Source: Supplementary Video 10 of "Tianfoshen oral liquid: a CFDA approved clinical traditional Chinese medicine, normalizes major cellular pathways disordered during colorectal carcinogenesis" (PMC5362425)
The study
The authors test Tianfoshen oral liquid (TFS), a Chinese medicine made from eight ingredients and already used for lung cancer, on human colorectal cancer cell lines, on a normal colon epithelial line (NCM460) and on tumours in mice.

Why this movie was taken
It is one of ten films, in pairs with and without TFS, that go with the growth measurements. It most likely shows human SW480 colorectal cancer cells in culture medium with 2.63 mg/ml TFS. Cells were plated in a 96-well plate and imaged in an IncuCyte ZOOM system. This is label-free phase contrast in grey, with no fluorescent marker. Single panel, one field of 2.40 x 1.80 mm, one frame per hour for 48 h; the printed clock gives day and hour. Scale bar 500 µm.

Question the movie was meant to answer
How do the number, shape and coverage of the cells change, if at all, over two days in this condition?

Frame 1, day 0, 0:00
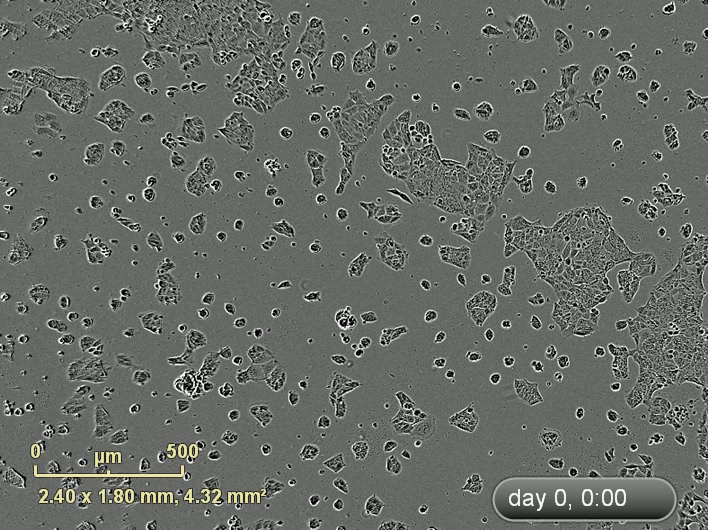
These colorectal cancer cells, probably DLD-1 given the paper's film order and the matching look of its untreated DLD-1 film, have attached to the well floor and are growing mainly as epithelial islands, the starting point for asking whether the herbal extract alters their growth. Cells in the large islands lie flat and polygonal against their neighbours, as expected of epithelial cells that hold together through cadherin junctions and grip the plastic through integrins. Between the islands, small clusters have angular, partly spread edges, while many single cells remain compact and phase-bright at the rim. The same mix of flat islands and compact single cells starts the untreated film, so the round ones are probably normal here: cells still spreading or rounding for division, with some perhaps dying; one frame cannot separate these. A few granular, refractile clumps probably contain piled-up or dying cells, and the fine debris suggests some loss already.

In DLD-1, truncated APC that cannot target beta-catenin for destruction (PMC3317983) and mutant KRAS (PMC3508995) favour Wnt and growth signalling, so unhindered islands should enlarge by division and spreading, then merge. About two thirds of the floor is open, leaving ample room for that. An effective treatment could slow division, weaken adhesion or kill cells; coverage alone cannot distinguish these, so cell shape and detachment matter too.

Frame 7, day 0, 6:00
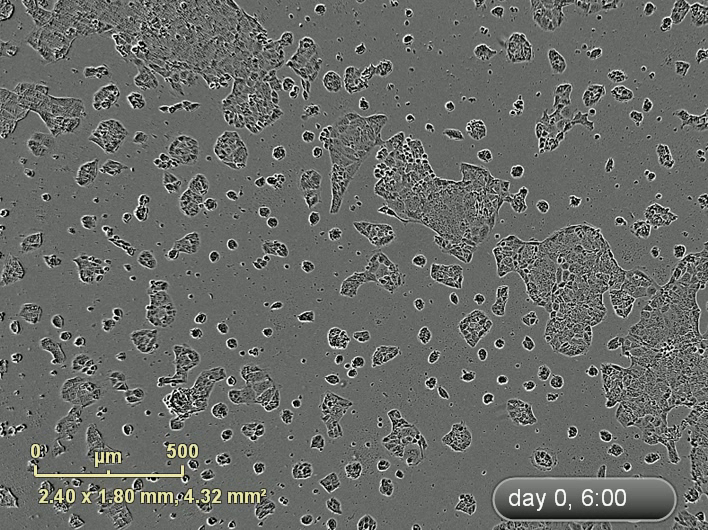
The cells are rearranging, joining and slowly taking up more floor. Two small neighbouring clusters below the central islands have met and fused into one arched group within about three hours, and a projecting lobe of the large right-hand island now bridges to the sheet beside it. Edge cells probably extend actin-driven lamellipodia until they touch, then cadherin contacts hold the groups together. Several clusters have also drawn in their angular corners and become rounder, and the large island's outline is smoother. This suggests actomyosin tension along the rim and stronger cell-cell adhesion, though early weakening of grip on the plastic could look similar.

Most single cells stay compact instead of flattening. Six hours of persistence makes brief mitotic rounding an unlikely explanation for most of them, but does not show that they are dying. Covered area rises by roughly an eighth, through spreading, division or both, which is less than the roughly one fifth gained in the untreated film. There is no mass detachment, so rapid killing is not evident. The shared displacement of all cells is field drift, not migration.

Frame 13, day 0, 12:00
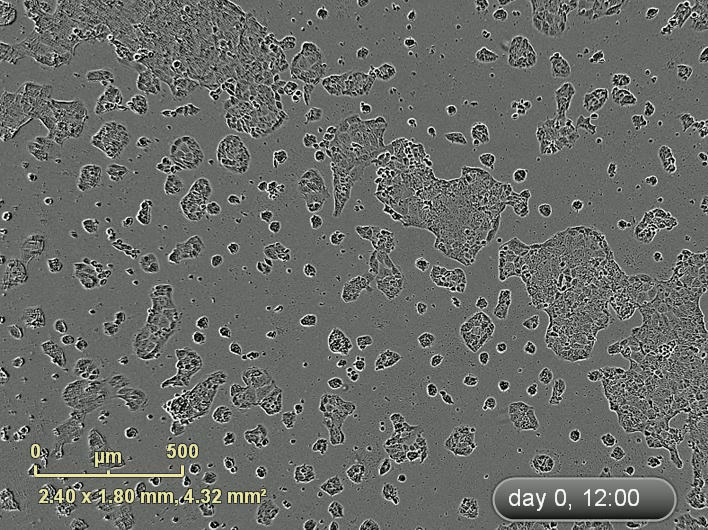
Islands are still fusing, and the population is also gaining ground. The small cluster above the arched group has joined it, and two pairs of clusters, one beside the upper large island and one in the lower left, have each become a single elongated patch. On the right, the cleft between the large island and the small lobe beside it has mostly closed over several hours. This gradual closure fits edge cells spreading into contact and then sealing junctions, with less free margin for the same number of cells.

Inside the large islands, individual outlines have become harder to follow and the texture finer, probably because cells are packing more tightly. Division probably contributes: one isolated spindle-shaped cell becomes two adjoining bodies between about 7:00 and 12:00, most simply read as daughters. In the upper right, a spiky cluster has gathered into a rounder patch, leaving a small group apart, so contraction accompanies the merging.

Coverage has risen by about a fifth to a quarter in 12 hours, from roughly 36% to 44% of the floor, without mass detachment. In the untreated film it rises by about 40% over the same hours, so growth here is present but slower. One field per condition cannot prove that difference.

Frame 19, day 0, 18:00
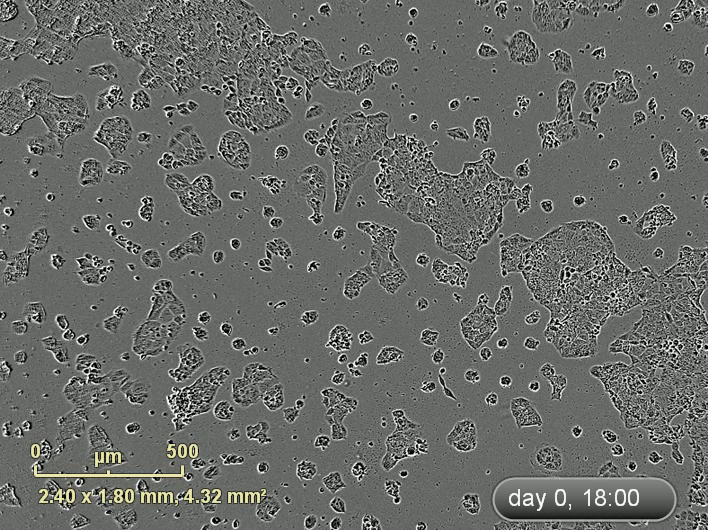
Islands keep sealing together, and rounded cells are now building up inside the largest ones. The remaining notch between the right-hand island and its lobe closes within about two hours, and the bridge to the neighbouring sheet becomes a broad, continuous junction. The elongated patch beside the upper island joins it, while two upper-right clusters fuse; a few single cells also touch small clusters, as expected when protruding edges meet and form adhesions.

From about 15:00, compact refractile bodies multiply in the middle of the right-hand island and in the adjoining sheet. Many patches of them last for hours, too long for single mitoses, although successive divisions could contribute. Crowded epithelia elsewhere squeeze out living cells that later die (PMC12571905), so extrusion and piling up are likely; local death is also possible. Untreated islands show similar bodies at this age, so they need not be a treatment effect. The two spindle-shaped cells in the open floor, probably sisters, stretch into an end-to-end chain, so at least some cells can still spread. Coverage gains have become small, about a twentieth in six hours, without mass detachment.

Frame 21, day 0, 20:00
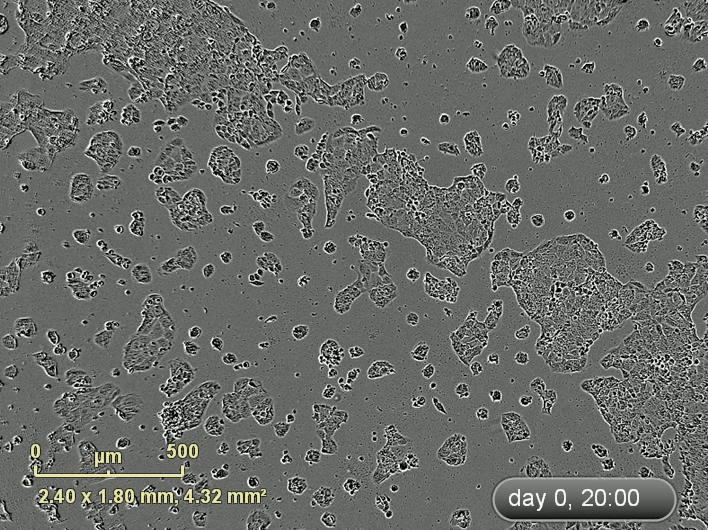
Local remodelling continues with no net gain in coverage, and the stretched pair of spindle cells has given up part of its length. By 19:00 the upper cell draws in from a narrow spindle to a rounded body capping the lower one, and the two remain in contact at 20:00. Weak substrate adhesions giving way to actomyosin contraction would explain this, whether during ordinary motility or as an early loss of grip.

Groups are still joining. Below the central islands, an angular cluster and its narrow neighbour now form one patch, and in the lower left a neighbouring patch meets the flat sheet. Nearby, the refractile cells at one end of a dense cluster have drawn into a tighter mound, probably through cell-cell adhesion and contraction, although dying cells could also collect there.

Refractile bodies persist in the right-hand island and adjoining sheet without a further clear build-up. Most single cells remain compact, with neither a burst of division nor mass detachment. The untreated population keeps covering new floor at this stage, so the halt in expansion is a real departure from it, though its cause is not visible.

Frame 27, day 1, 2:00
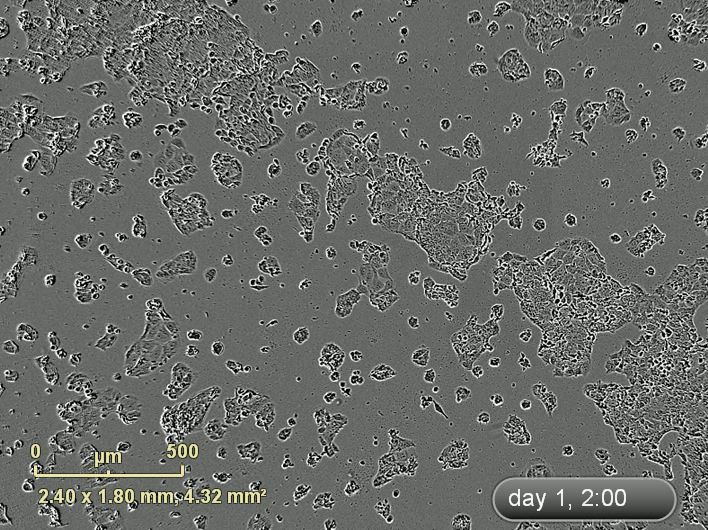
The islands have turned from sealing together to losing their smooth, flat form. Through the right-hand island, refractile cells and narrow dark gaps spread outward from the middle, most clearly from about 23:00, until mainly the upper cap still looks like a flat sheet. Slits and elongated refractile cells also appear where its lobe had joined. The adjoining sheet and the upper-left island coarsen too, so this is not one local spot of crowding.

Cells are probably shortening and rounding as actomyosin tension outweighs their junctions and integrin grip. Small groups support this: the upper-right cluster breaks into a knobbly, spiky mass, and the tapered patch beside the central island narrows. Crowding alone fits poorly, since these small groups have free floor around them. Spent medium also fits poorly, because the denser untreated film stays flat and keeps expanding at this age. Stress from treatment or early death could each cause it.

The rounded partner of the spindle cell moves off and reaches a neighbouring cluster by about 22:00, and the remaining spindle lengthens again, so that cell is still motile. Coverage has started to slip, yet most cells remain attached, so death is not established.

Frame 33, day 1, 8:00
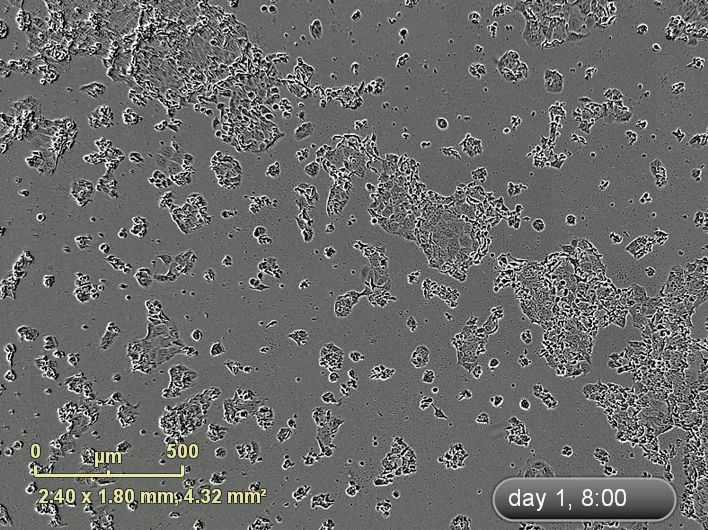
The loss of flat form is spreading from the island interiors to the margins and small groups, and cells now pull apart where they had joined. The upper cap of the right-hand island, its largest smooth part, breaks up gradually into narrow refractile cells and gaps, while a patch on its left flank and part of its lower lobe keep a finer, flatter texture. Its bridge to the neighbouring sheet thins as an open notch cuts in from below, leaving a few flat cells spanning it, so that junction is partly reversing.

Small groups retract too: the tapered patch beside the central island shrinks to a knobbly string, and the flat triangular patch in the lower left gains concave edges and pointed corners. At the left edge, the sheet linking two dense clusters thins as cells gather at its sides. Such edges suggest cells contracting between remaining anchor points, so integrin grip is failing unevenly rather than everywhere. Parts of the central island still look flat and polygonal.

The slow, hour-by-hour course argues against sudden lysis. Coverage slips by nearly a tenth, mainly through shrinkage, since most clusters and single cells stay in place. Stress or early death are both possible; neither is established.

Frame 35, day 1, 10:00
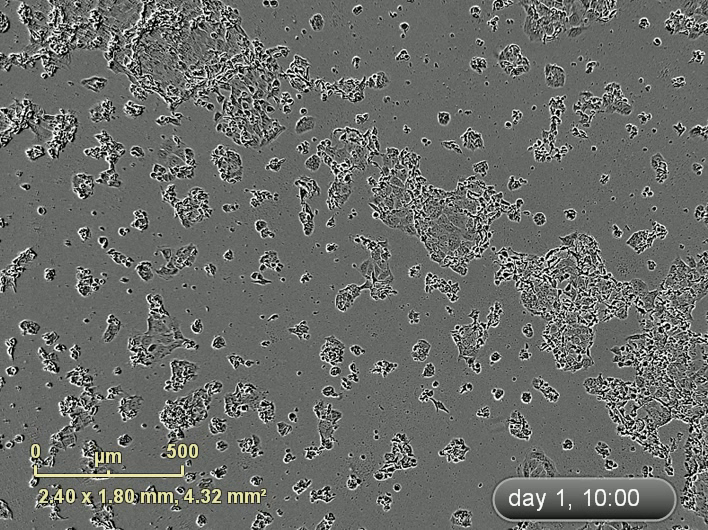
The islands keep contracting, and the tension now seems to be opening holes inside sheets as well as pulling in their edges. In the upper part of the right-hand island, a dark gap among the refractile cells widens over the two hours. In the adjoining sheet, a similar clearing opens beside a patch of flat cells that still holds. The pointed corner at the base of the bridge pulls back and becomes blunt, but a few cells keep the two groups joined.

Such tearing next to intact patches fits actomyosin pull breaking the weaker junctions and integrin contacts first; loss of individual cells could also leave gaps. The upper-left island's lower lobe loosens too, and the lower-left triangular patch narrows a little more, while the central island's core stays largely flat.

Single cells mostly remain in place, without mass detachment. Contraction therefore explains the slight loss of cover better than widespread cell loss, though dying cells cannot be excluded without a death marker.

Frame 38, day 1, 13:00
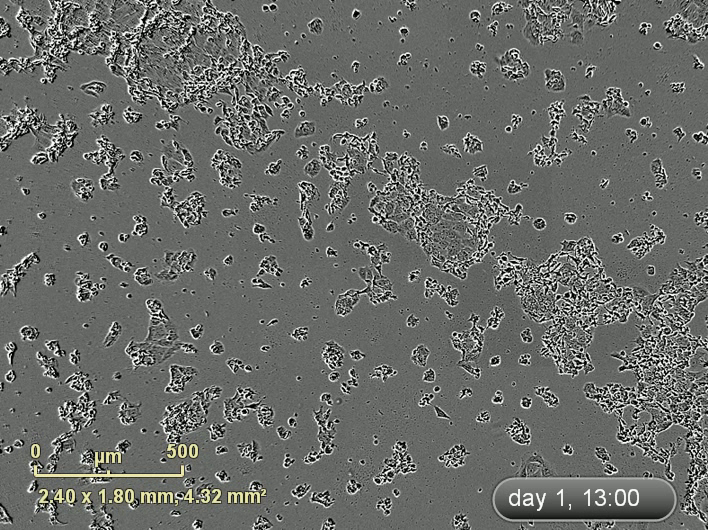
The cells continue to contract, and the shape change now reaches places that had held out. The lower lobe of the right-hand island, still partly flat at 10:00, becomes a mesh of narrow refractile cells separated by gaps. The upper-left island's lower lobe coarsens in the same way, while the central island's flat core shrinks inside a thickening refractile rim.

In the adjoining sheet, the clearing beside the flat patch becomes a rounded hole bordered by compact cells, and the patch itself shrinks. Its steady widening suggests that cells at the hole's edge are pulling back as tension exceeds their grip, although loss of cells could contribute. Thin, pointed cells project from this sheet's edge, probably because a few attachments hold while cell bodies retract. The bridge still holds through a few flat cells.

The isolated spindle keeps changing shape from hour to hour: it is long and thin at 11:00, reaching toward the neighbouring cluster, and broader and partly drawn back by 13:00. That cell is therefore still alive and motile amid the general contraction. Single cells mostly stay put, so the population is still losing spread area more than cell number; failing viability elsewhere remains possible but unproven.

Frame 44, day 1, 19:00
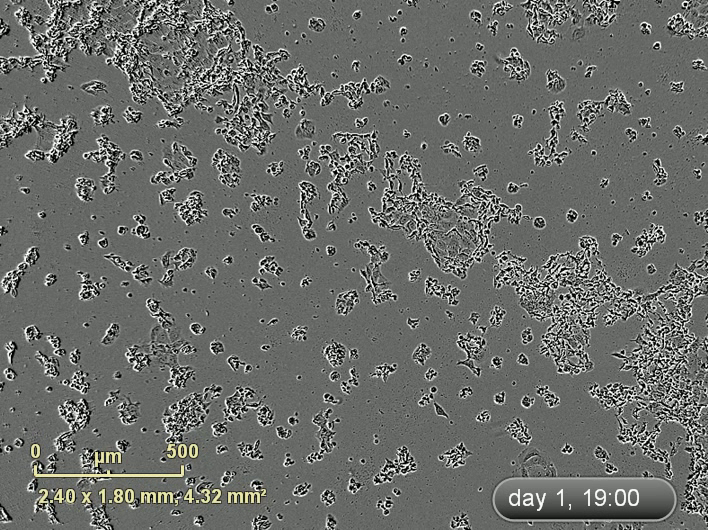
The contraction now breaks into the largest flat refuge. The central island's polygonal core holds until about 15:00. A bright-edged split then opens inside it by 16:00, and more follow, while its upper-left part thins into strands separated by open floor. Junctions in the core are probably giving way as tension rises around them. Below, the arched group that fused on the first day comes apart: its last thin link stretches until about 14:00 and has parted by 16:00.

Beside the right-hand island, the rounded hole keeps widening and the flat patch next to it shrinks. The bridge survives, but mostly as narrow refractile cells.

The lower-left triangular patch changes differently. Refractile, elongated cells cross it at 15:00, but from about 17:00 its cells look thin and low in contrast, with rounded, nucleus-like outlines inside them, and the patch touches the cluster below. Thin spreading would look like this; leaky cells that have lost contents could also fade, and without a viability dye neither is certain. A few isolated flat cells stay spread, so retraction is not universal, and most clusters and single cells remain attached.

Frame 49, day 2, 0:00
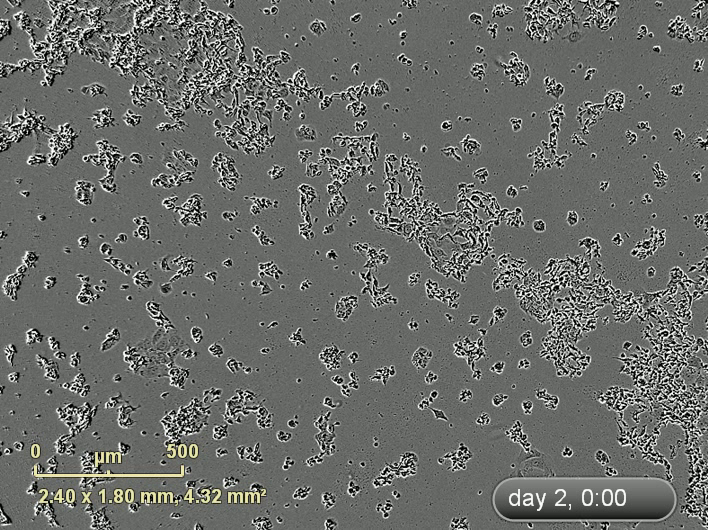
The cells lose most of their last large flat area as contraction reaches the central island's core. There, the splits open further and polygonal cells become narrow and bright-edged, with only a few flat remnants by 0:00. At the left edge, a thin strand still links two dense clusters, and the bridge narrows but holds through thin cells, as expected when a few contacts remain under tension.

The lower-left patch goes the other way. A thin veil of cells extends from its side, flat cells with nucleus-like outlines appear along its lower edge, and its refractile middle softens, so some cells are probably spreading again. Leaking, dying cells could also lose contrast, but they would not be expected to gain ground.

Over two days, coverage rises from roughly 36% to 46%, then falls to about 38%, close to where it began, with shape changing far more than attachment. About nine in ten of the small isolated groups and single cells present at the start still have cells in the same place. The film that appears to be the untreated pair starts at the same coverage and ends near 90%, still flat, so expansion fails here. Slowed division and death cannot be separated without viability data.

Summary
Colorectal cancer cells, probably DLD-1 with 2.63 mg/ml TFS, grow as epithelial islands whose form depends on a balance: integrin grip and cell-cell junctions hold cells flat, while actomyosin tension pulls them in. For the first 18 h adhesion and growth prevail. Neighbouring clusters meet and fuse, the cleft in the right-hand island closes, that island bridges to the adjoining sheet, and covered floor rises by about a quarter. From about 15:00 refractile cells accumulate inside the largest islands, as they also do without treatment. Coverage then stalls, and between about 23:00 and day 1, 2:00 the balance turns: cells narrow and brighten, and gaps open between them. By 13:00 on day 1 most islands are meshes of refractile cells, with a hole widening in the right-hand sheet. The central island's flat core splits from about 16:00 and is nearly gone by day 2, 0:00. Most clusters and single cells remain attached, so the population loses its spread form more than its hold on the floor. The molecular steps are inferred, since nothing is labelled.

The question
The movie answers this for shape and coverage. Flat polygonal sheets at day 0, 0:00 and 18:00 become loosened at day 1, 2:00, and narrow, refractile and gapped at day 1, 13:00 and day 2, 0:00. Coverage rises from roughly 36% to 46% by about 18:00 to 21:00, then falls to about 38%, mainly because cells shrink and sheets open. Cell number is not resolved: crowded cells cannot be counted, and balanced division and death would look similar. The paper's untreated DLD-1 film starts at the same coverage, already expands faster in the first 12 h, and reaches about 90% at day 2, 0:00 with flat, merged sheets. The result therefore fits growth suppression and stress by TFS. Two limits remain: this film's identity rests on file order, matching looks and stage shifts at the same hours as the untreated film, and there is one field per condition.

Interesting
First, the shape change is delayed, then appears in several islands within hours, including small groups with free floor around them. The denser untreated film stays flat at that age, so neither crowding nor spent medium explains it well; a slowly building effect of the extract does. Confidence is moderate; washing out the extract at 18 h, beside untreated wells, would test whether the change can be stopped.

Second, groups that fused later separate while many cells stay attached, and pointed corners and holes form beside flat patches. Tension may be breaking the weaker junctions and anchors first. The pattern is clear but the mechanism is a guess; E-cadherin and paxillin imaging, with and without a ROCK or myosin inhibitor, would test it.

Third, the lower-left patch turns thin and low in contrast from about day 1, 17:00, then extends a thin veil and flat cells by day 2, 0:00, against the general retraction. Some cells are probably spreading again, although leaky, dying cells can also lose contrast. Confidence is low to moderate; a live membrane label with propidium iodide and caspase-3/7 reporters would separate these.

